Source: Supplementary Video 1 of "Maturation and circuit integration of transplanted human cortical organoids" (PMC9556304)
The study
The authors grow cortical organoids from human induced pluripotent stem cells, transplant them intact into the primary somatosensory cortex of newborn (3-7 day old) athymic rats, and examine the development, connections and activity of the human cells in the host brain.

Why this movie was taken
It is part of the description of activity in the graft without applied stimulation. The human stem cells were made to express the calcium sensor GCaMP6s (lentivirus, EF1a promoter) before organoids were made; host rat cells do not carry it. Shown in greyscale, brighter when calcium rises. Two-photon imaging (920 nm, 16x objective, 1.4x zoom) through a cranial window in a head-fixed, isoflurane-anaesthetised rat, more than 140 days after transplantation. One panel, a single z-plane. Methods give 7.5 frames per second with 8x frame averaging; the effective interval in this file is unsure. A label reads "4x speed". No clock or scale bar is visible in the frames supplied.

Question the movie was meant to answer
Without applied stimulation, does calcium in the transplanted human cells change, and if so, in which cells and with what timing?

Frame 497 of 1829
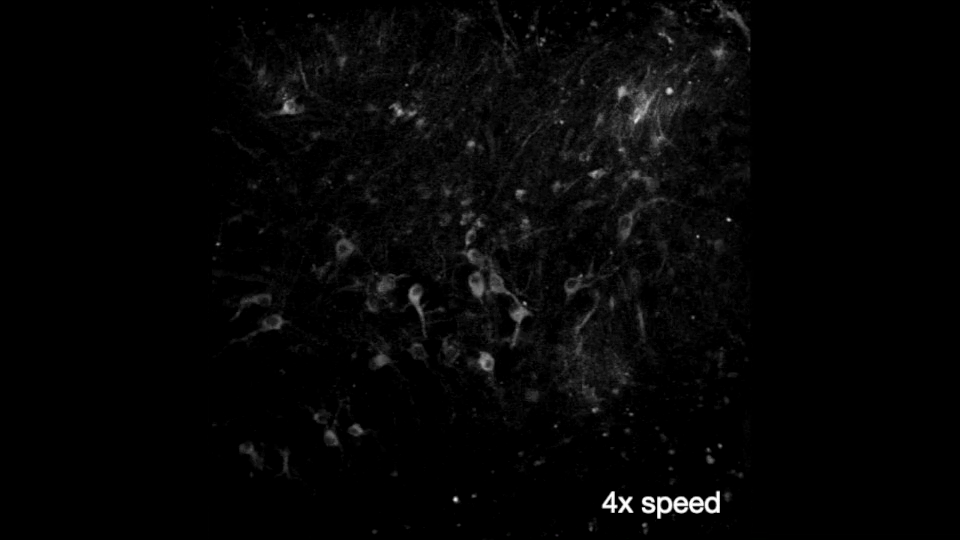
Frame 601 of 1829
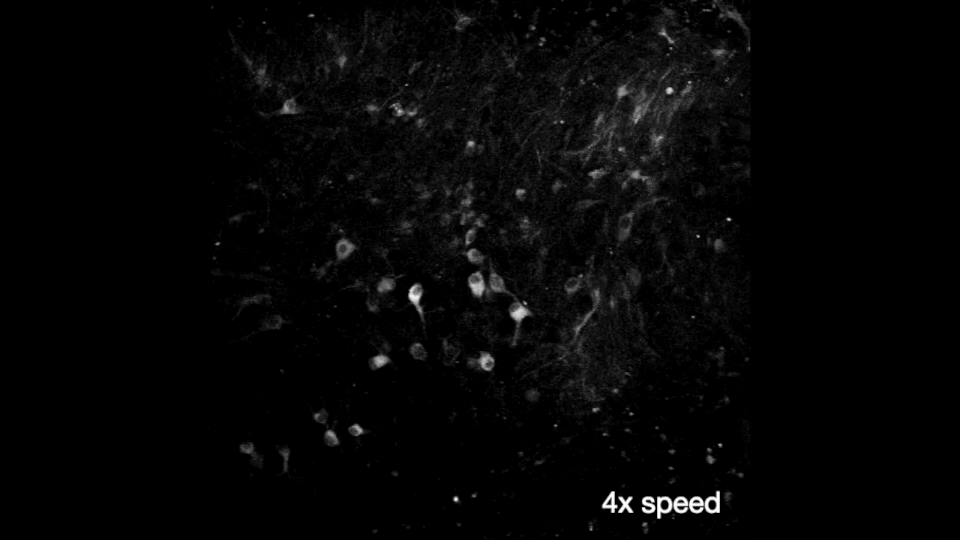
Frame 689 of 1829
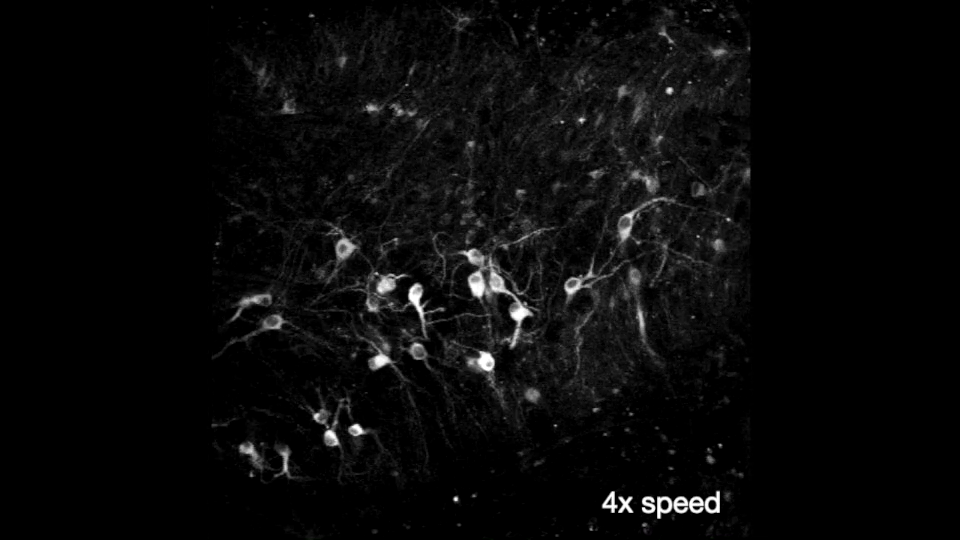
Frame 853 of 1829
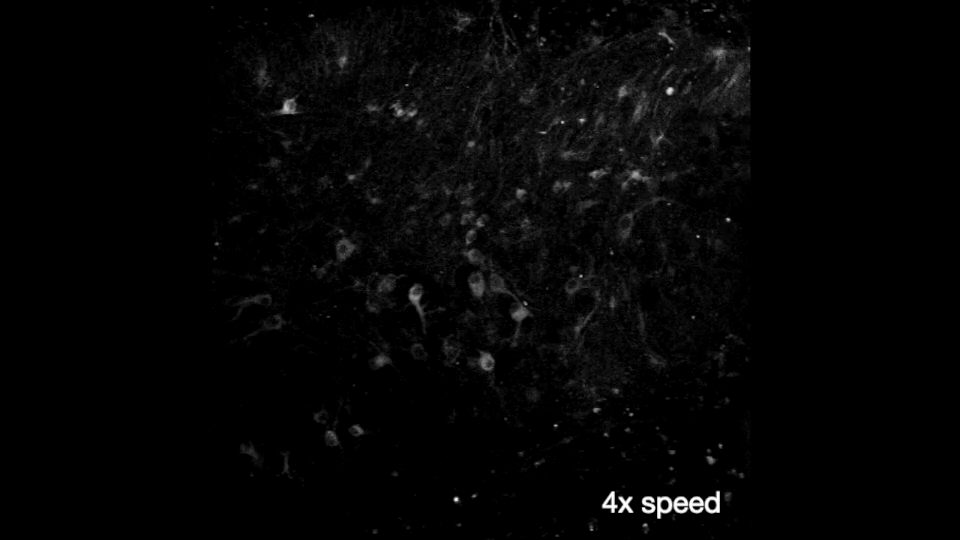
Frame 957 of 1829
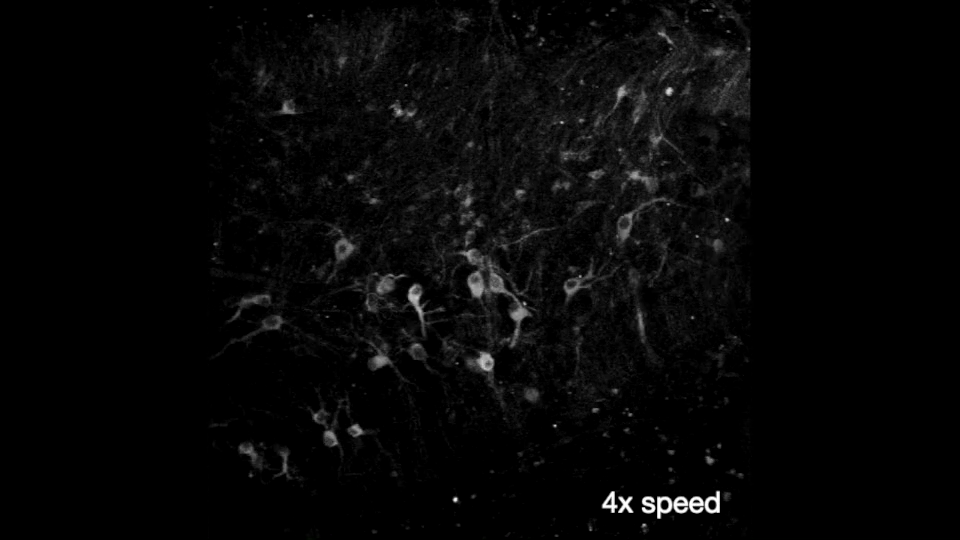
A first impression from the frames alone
Some glia-like cells appear to switch on and stay on, accumulating through the movie. Seen: the star above the right-hand neurons is missing at 81-430, even during full bursts; it appears at about 480-497, is clear by 580 and stays bright to 1829. The corner star becomes prominent later and persists, and a small cell left of the column stands out from about 1629 onward. This differs from the transient fans. Inference: sustained calcium elevation in astrocytes, perhaps a progressive state change as anaesthesia or imaging continues. Two-photon illumination itself can raise astrocyte calcium, so a light-induced effect is a serious possibility, as is slow focal drift bringing cells into the plane.

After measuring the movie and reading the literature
Star-shaped graft cells brighten; lasting switch unproven
Five star-shaped or small, possibly glial, human cells in one graft brightened at different times over about four minutes; four were still bright at the end and one faded, and a slow change in the imaged tissue plane means a true lasting calcium build-up is not shown.

The tests that would decide this question cannot be run: there is no glial marker, no reference fluorophore, no change of laser power and only one plane in one graft. What follows is limited to five cells.

In this human graft, neurons below fire in synchronised bursts. Above them are star-shaped and small cells with slower changes. The first reader proposed that some switch on, stay on and accumulate.

Part of this is seen. With bursts excluded, all five measured cells end brighter than they began relative to a local ring. Four show abrupt rises of 1-17 s at different times; the star above the right-hand neurons only ramps. At the end, four of five keep 74-89% of their maximum rise, which favours the reader. The fifth, at upper left, lights near frame 1200 and loses 85%. Of the four kept cells, one lost 52% before recovering and another fell between two rises. 'Missing early' is wrong for three cells, which were dim but visible at the start; it fits the neighbouring star at (450,138). A wider count, 116 of 150 sites reversing, mixes neurons, processes and puncta and cannot speak for star cells.

Is it calcium or focus? Landmark puncta show no unusual change at any of five abrupt onsets, in either of two regions, so a focus jump is unlikely. Gradual drift is another matter. A tube at the left edge comes into view, tubes in the upper graft change shape, and puncta similarity falls to 0.76. Over the same period the upper graft brightens as a whole, 44 of 88 sites rising and 7 falling, while the dark margin stays flat. Cell traces also correlate with their surroundings (0.31-0.83). The regional rise therefore cannot be credited to accumulating glia.

I think the abrupt rises are mostly calcium (about 0.65) and the cells probably astroglia (about 0.6, by shape and by the human GFAP+ cells in Fig. 1f). Cause is untested: four of five onsets lie within 1.6 s of a burst peak, but this is not beyond chance (p=0.17), and laser effects are open.

Minutes-long astrocyte plateaus beside population bursts are known in anaesthetised rat cortex (PMC387267). The source paper reports synchronous activity, and Fig. 4i plots a few slow non-synchronous rows without comment. What is left is a modest new setting, probable human glia in an intact organoid graft, with permanence and accumulation not established.

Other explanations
- Drift alone (about 0.25). For: landmarks change slowly over the movie. Against: no unusual landmark change at 5 of 5 abrupt onsets in either region; the upper-left star fades again.
- Lasting state change in astroglia, the reader's idea (about 0.2). For: 4 of 5 cells end with 74-89% of their rise kept. Against: partial falls in between, one cell fades, recording too short, drift present.
- Laser-evoked astroglial calcium (about 0.2 as a major contributor). For: upward asymmetry 44 to 7; other papers report surges within minutes at excess power (as cited in PMC2424136). Against: drift gives the same trend; no power is stated in the Methods passage read. Untested.
- Burst-triggered glial responses (about 0.2). For: 4 of 5 onsets within 1.6 s of a burst peak. Against: p=0.17; most bursts trigger nothing.
- Neurons, OPCs or other cells rather than astroglia (about 0.3-0.4): human OPC-lineage cells exist in these grafts (Fig. 1f, g). Microglia are rat-derived, so should not carry the sensor.
- Gain or display change (about 0.03): dark margin is flat.

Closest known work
Nearest: PMC387267 (opened). Two-photon, anaesthetised rat cortex; 52% of astrocytes had calcium plateaus >50 s in 10 min (mean 160 s; 211 s with population bursts at about 0.15 per s). Same: host setting, slow plateaus beside rhythmic bursts, minutes-long durations. Differs: rat astrocytes, dye-loaded.
- PMC2424136 (opened): spontaneous astrocyte surges in rat somatosensory cortex, median 22 s; laser effect tested through event rate over time. Differs: rat cells, many animals.
- PMC12250119 (opened): GCaMP6f in engrafted human iPSC astrocytes, slices and awake mouse. Differs: dissociated astrocytes; in vivo responses probably movement-induced.
- PMC9792589 (search result only): human organoids in mouse cortex; the abstract does not describe glial calcium.
Left as new: only that such slow rises are visible in probable human glia inside an intact organoid graft; five cells, one animal.

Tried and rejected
- 'Most fade again' (my first draft): withdrawn for star cells; 1 of 5 clearly faded. The 116 of 150 reversals are from a mixed set.
- 'Not burst-locked': withdrawn; p=0.17 with five onsets.
- Early absence: rejected for star R, corner and left cell.
- In-plane motion: within about 0.5 px.
- Focus jump at onsets: not found, 10 of 10 comparisons. Slow drift: not excluded.
- Gain change: dark margin flat.
- Epoch durations (median 24 s, 65 completed epochs) come from mixed upper-graft sites and are biased against long ones; 22 were cut off by the movie's ends.

